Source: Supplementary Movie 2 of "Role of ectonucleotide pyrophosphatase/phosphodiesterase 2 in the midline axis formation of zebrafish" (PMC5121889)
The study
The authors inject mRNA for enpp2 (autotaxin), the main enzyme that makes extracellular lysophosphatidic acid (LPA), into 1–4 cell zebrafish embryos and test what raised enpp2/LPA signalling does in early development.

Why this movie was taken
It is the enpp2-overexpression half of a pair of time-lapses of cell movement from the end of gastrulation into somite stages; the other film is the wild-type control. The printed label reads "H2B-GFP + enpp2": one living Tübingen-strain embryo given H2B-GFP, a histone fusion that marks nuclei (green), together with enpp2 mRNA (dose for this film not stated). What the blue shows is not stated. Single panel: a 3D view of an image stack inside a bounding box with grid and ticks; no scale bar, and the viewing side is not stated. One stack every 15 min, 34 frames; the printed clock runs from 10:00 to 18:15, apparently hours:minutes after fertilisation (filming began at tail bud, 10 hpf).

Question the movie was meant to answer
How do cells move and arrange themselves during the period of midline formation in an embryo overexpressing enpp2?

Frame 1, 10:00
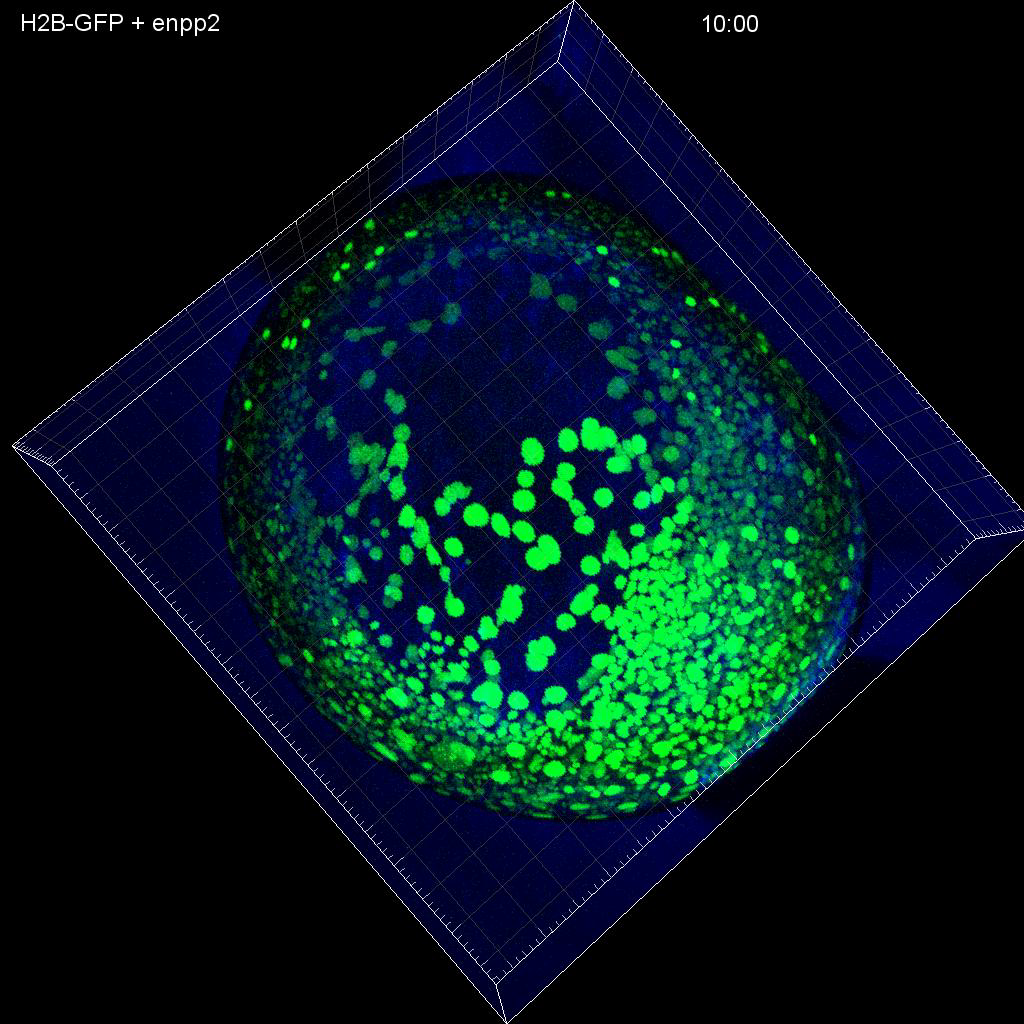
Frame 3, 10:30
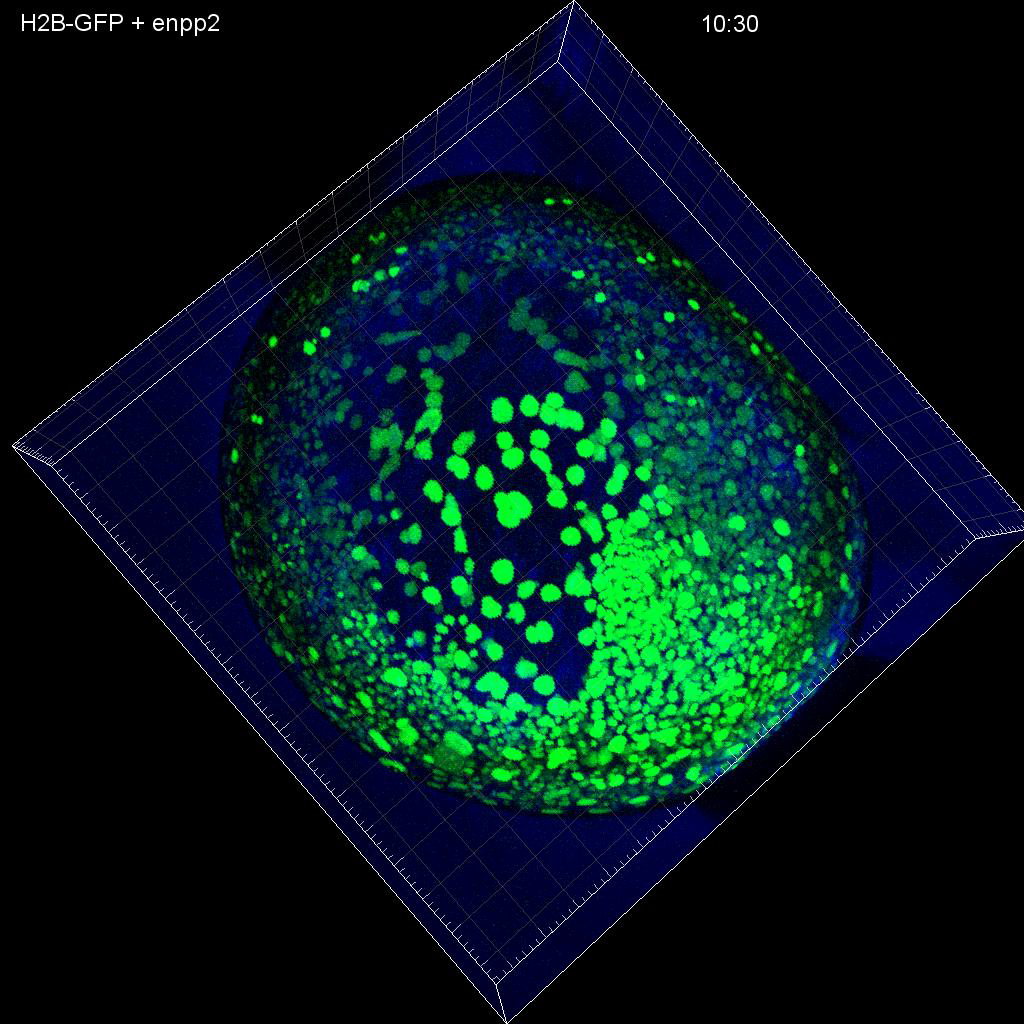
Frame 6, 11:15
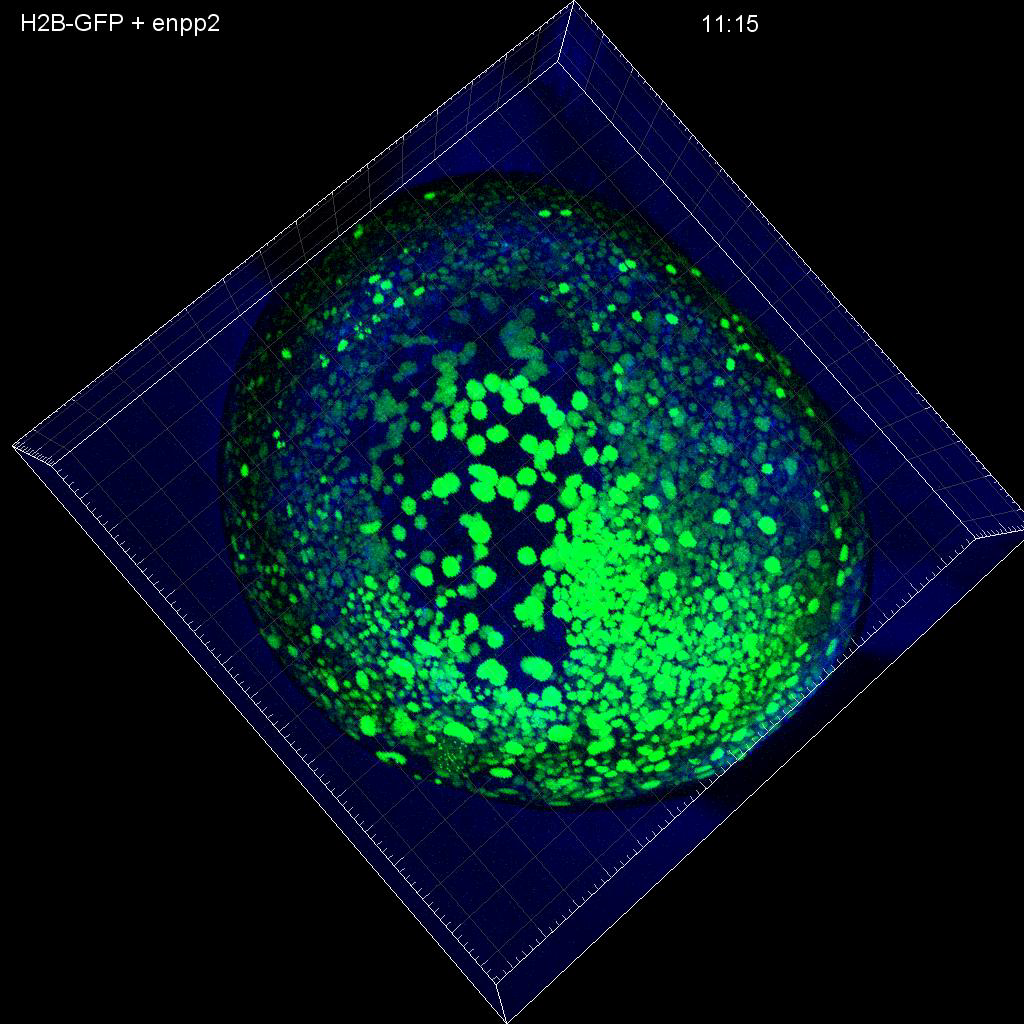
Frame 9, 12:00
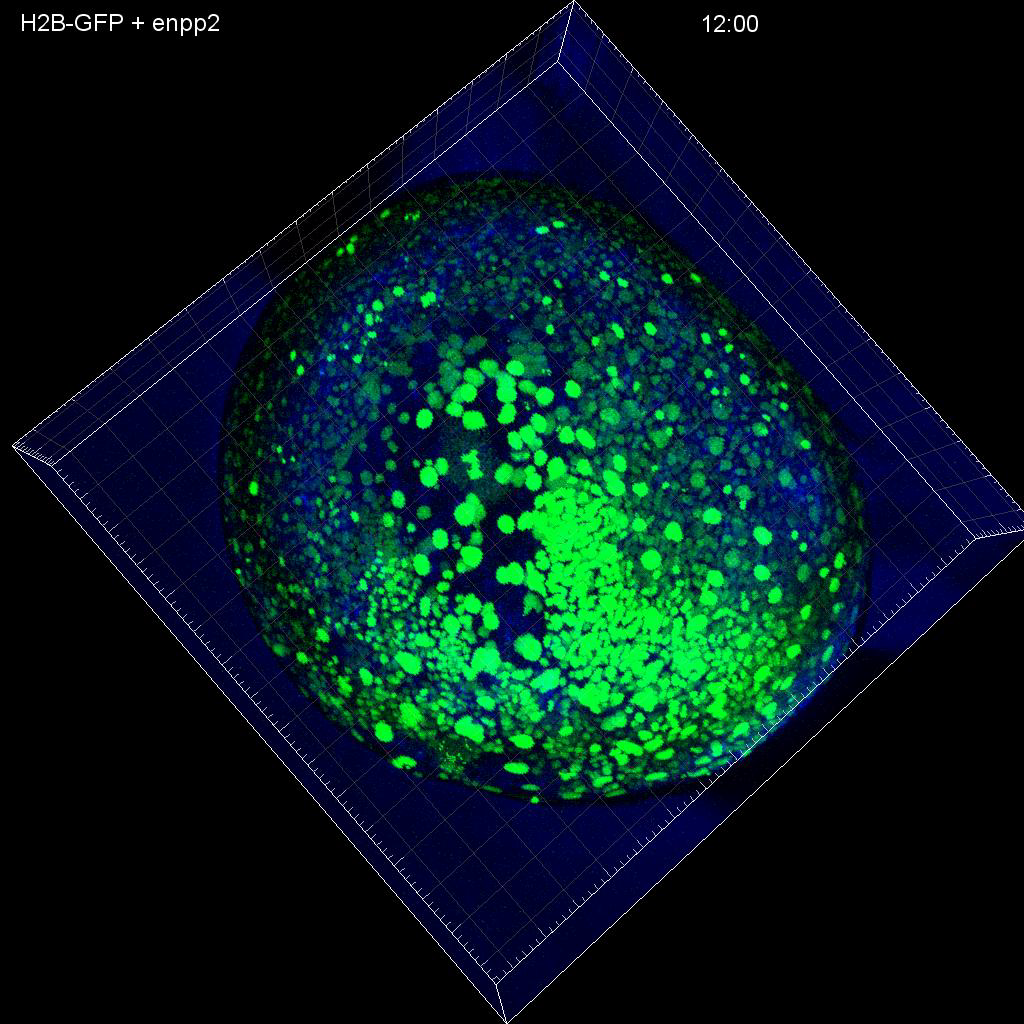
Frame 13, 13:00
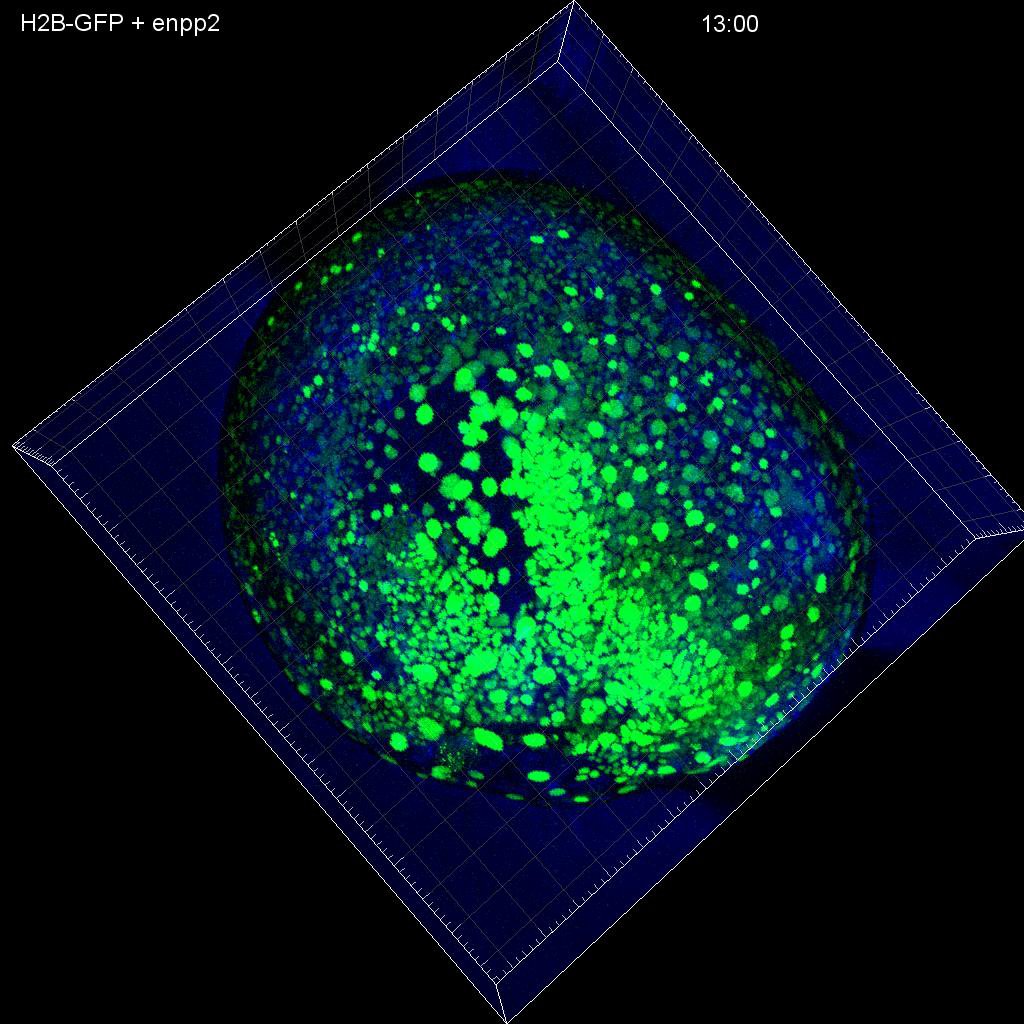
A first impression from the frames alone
Late slit-like closure: covering layers cross the yolk hours before small embryonic cells fill in, while convergence continues. Seen in the frames: large nuclei enter the sparse opening within the first 30 min, while the dense front of small nuclei lags. The gap narrows from its flanks far more than it shortens. A small pocket without small nuclei lasts until about 17:30. The bright sheet meanwhile narrows into a straight band. Notes on the paired wild-type film put its sealing at 12:30. Inference: medial convergence is largely intact, while vegetal spreading of deep cells is selectively slow and uncoupled from the enveloping layer and yolk syncytium. The axis then assembles around a persistent hole. This is more specific than a general developmental delay, which should slow all movements alike.

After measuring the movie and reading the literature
One enpp2 embryo closes its yolk hole late
In the one filmed fish embryo given extra enpp2, the last gap in the small-celled embryonic layer over the yolk closed about 5.5 hours later than in the one control film, and it stayed open as a slit and pocket beside the forming body axis; whether enpp2 caused this is untested.

This rests on one enpp2 embryo and one control. No layer was labelled, the control's covering was not filmed, and no drug or control-mRNA film exists. Cause cannot be tested here.

Before its axis forms, a zebrafish embryo wraps its yolk. A thin enveloping layer and yolk syncytial nuclei lead; the small deep cells that build the body follow. The first reader saw the first step happen early and the second very late.

That observation holds. At 10:00 part of the enpp2 opening has no nuclei at all; the largest empty circle shrinks from 72 to 24 px radius by 10:45. The opening is then a black field with scattered large nuclei, ringed by small ones. It narrows more than it shortens, becomes a slit, then a pocket, and is last detected at 17:45. The control hole falls from 124,928 px at 10:00 to nothing at 12:30. Sealing is about 5.5 h later in the enpp2 embryo. The enpp2 hole needed hand-set search boxes, so its areas are rough.

The interpretation is only partly supported. The control also has large nuclei ahead of a small-cell rim, and its hole also turns oval, so only duration and degree differ. The covering layers are late too. A uniform slowdown would need the control to have been covered near 7:25, which seems early but was not filmed. Convergence is the weakest part. By eye the bright band sharpens. The dense zone narrows 44% from 14:00 to 18:15, against 47% in the control, but over the whole film it starts and ends at 0.31 of the diameter, and half-maximum width widens again after 15:00. 'Convergence intact' is not shown.

Patchy labelling is unlikely: the blue channel is darker in the pocket than on the left flank in 5 of 5 frames, and faint surrounding nuclei are missing inside. However, blue texture does not separate them in the two latest frames. Later exposure of yolk does happen elsewhere, but this pocket descends from the first opening.

The paper mentions migration defects 'during epiboly', pictures the opening in Fig. 3G, and reports a broader, bent midline; it gives no closure time or layer difference. The nearest paper opened, on Chp-PAK-PIX loss, shows the same kind of deep-cell lag with a general delay; cofilin 1 knockdown is similar. What is left as new is one enpp2 embryo showing it. Scoring each layer's margin from 6 h in several embryos, with control mRNA and the authors' inhibitors, would decide.

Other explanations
1. General slowing or injury of a weak embryo (about 35%). For: the covering layers are late too; detected nuclei are fewer (750-984 against 2,024-2,498 in sampled frames, a check, though detection differs between films); convergence measures do not firmly show a normal pace. Against: the factor argument above, and a single axial band forming beside a still open hole.

2. Mosaic H2B-GFP label, with unlabelled cells in the pocket (about 7%). For: injection at the 1-4 cell stage, uneven brightness. Against: blue, which looks like transmitted light, is darker in the pocket than on the left flank in 5 of 5 sampled frames (48-60 against 64-82); faint nuclei around the pocket at gain 4 are absent inside. Counter-evidence: blue texture is no smoother in the pocket at frames 20 and 24 (s.d. 16.8 and 18.7 against 16.2 and 19.0), and at frame 24 a small region above it was darker (55.9 from 17 pixels).

3. Deep cells left the pocket late rather than never entering (about 5%). For: a second deep-cell-free patch opens at the lower edge from about 12:45 and the right flank clears from about 14:00. Against: the pocket is continuous with the 10:00 opening.

4. Depth or view artefact (about 3%). Tilt alters apparent length and width but would not keep a hole black for 7 h while nuclei in it stay bright.

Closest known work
Nearest opened: PMC2853574 (passages read): loss of Chp, PAK or PIX delays yolk-plug closure and depletes deep cells from the leading edge, with a general delay of the yolk and enveloping layers too. Same pattern; different genes, and loss rather than excess. It also states that E-cadherin mutants arrest deep cells but not the covering layers.

PMC3008747 (passages read): cofilin 1 knockdown slows deep-cell epiboly but not the enveloping layer, which runs 2-3 cell rows ahead; convergence and extension are reduced there.

PMC5121889 (source, read): enpp2 overexpression, with axis markers partly rescued by an LPA1-3 antagonist and a ROCK inhibitor; no closure timing.

PMC3994051 (abstract only): excess March8 lowers surface E-cadherin and impairs adhesion.

Left as new: only that the pattern appears in one enpp2-injected embryo, with its timing.

Lead from memory, not opened: Galpha12/13 slowing epiboly by inhibiting E-cadherin; searches did not return it, and a guessed id was not in the open collection.

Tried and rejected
Hole by distance to small nuclei: failed in enpp2 from frame 9. Small-object coverage map: mistook the saturated band for hole. Dark-fraction tracking without boxes: good in control, leaked to the dim left flank in enpp2; replaced by hand-set boxes and a visual check. Half-maximum band width: unreliable with saturation, and it does not show steady narrowing. Dense-zone width: narrows only after 14:00. First nucleus detector: missed most nuclei. Rejected idea: that large nuclei ahead of small ones is itself abnormal; the control shows it too.

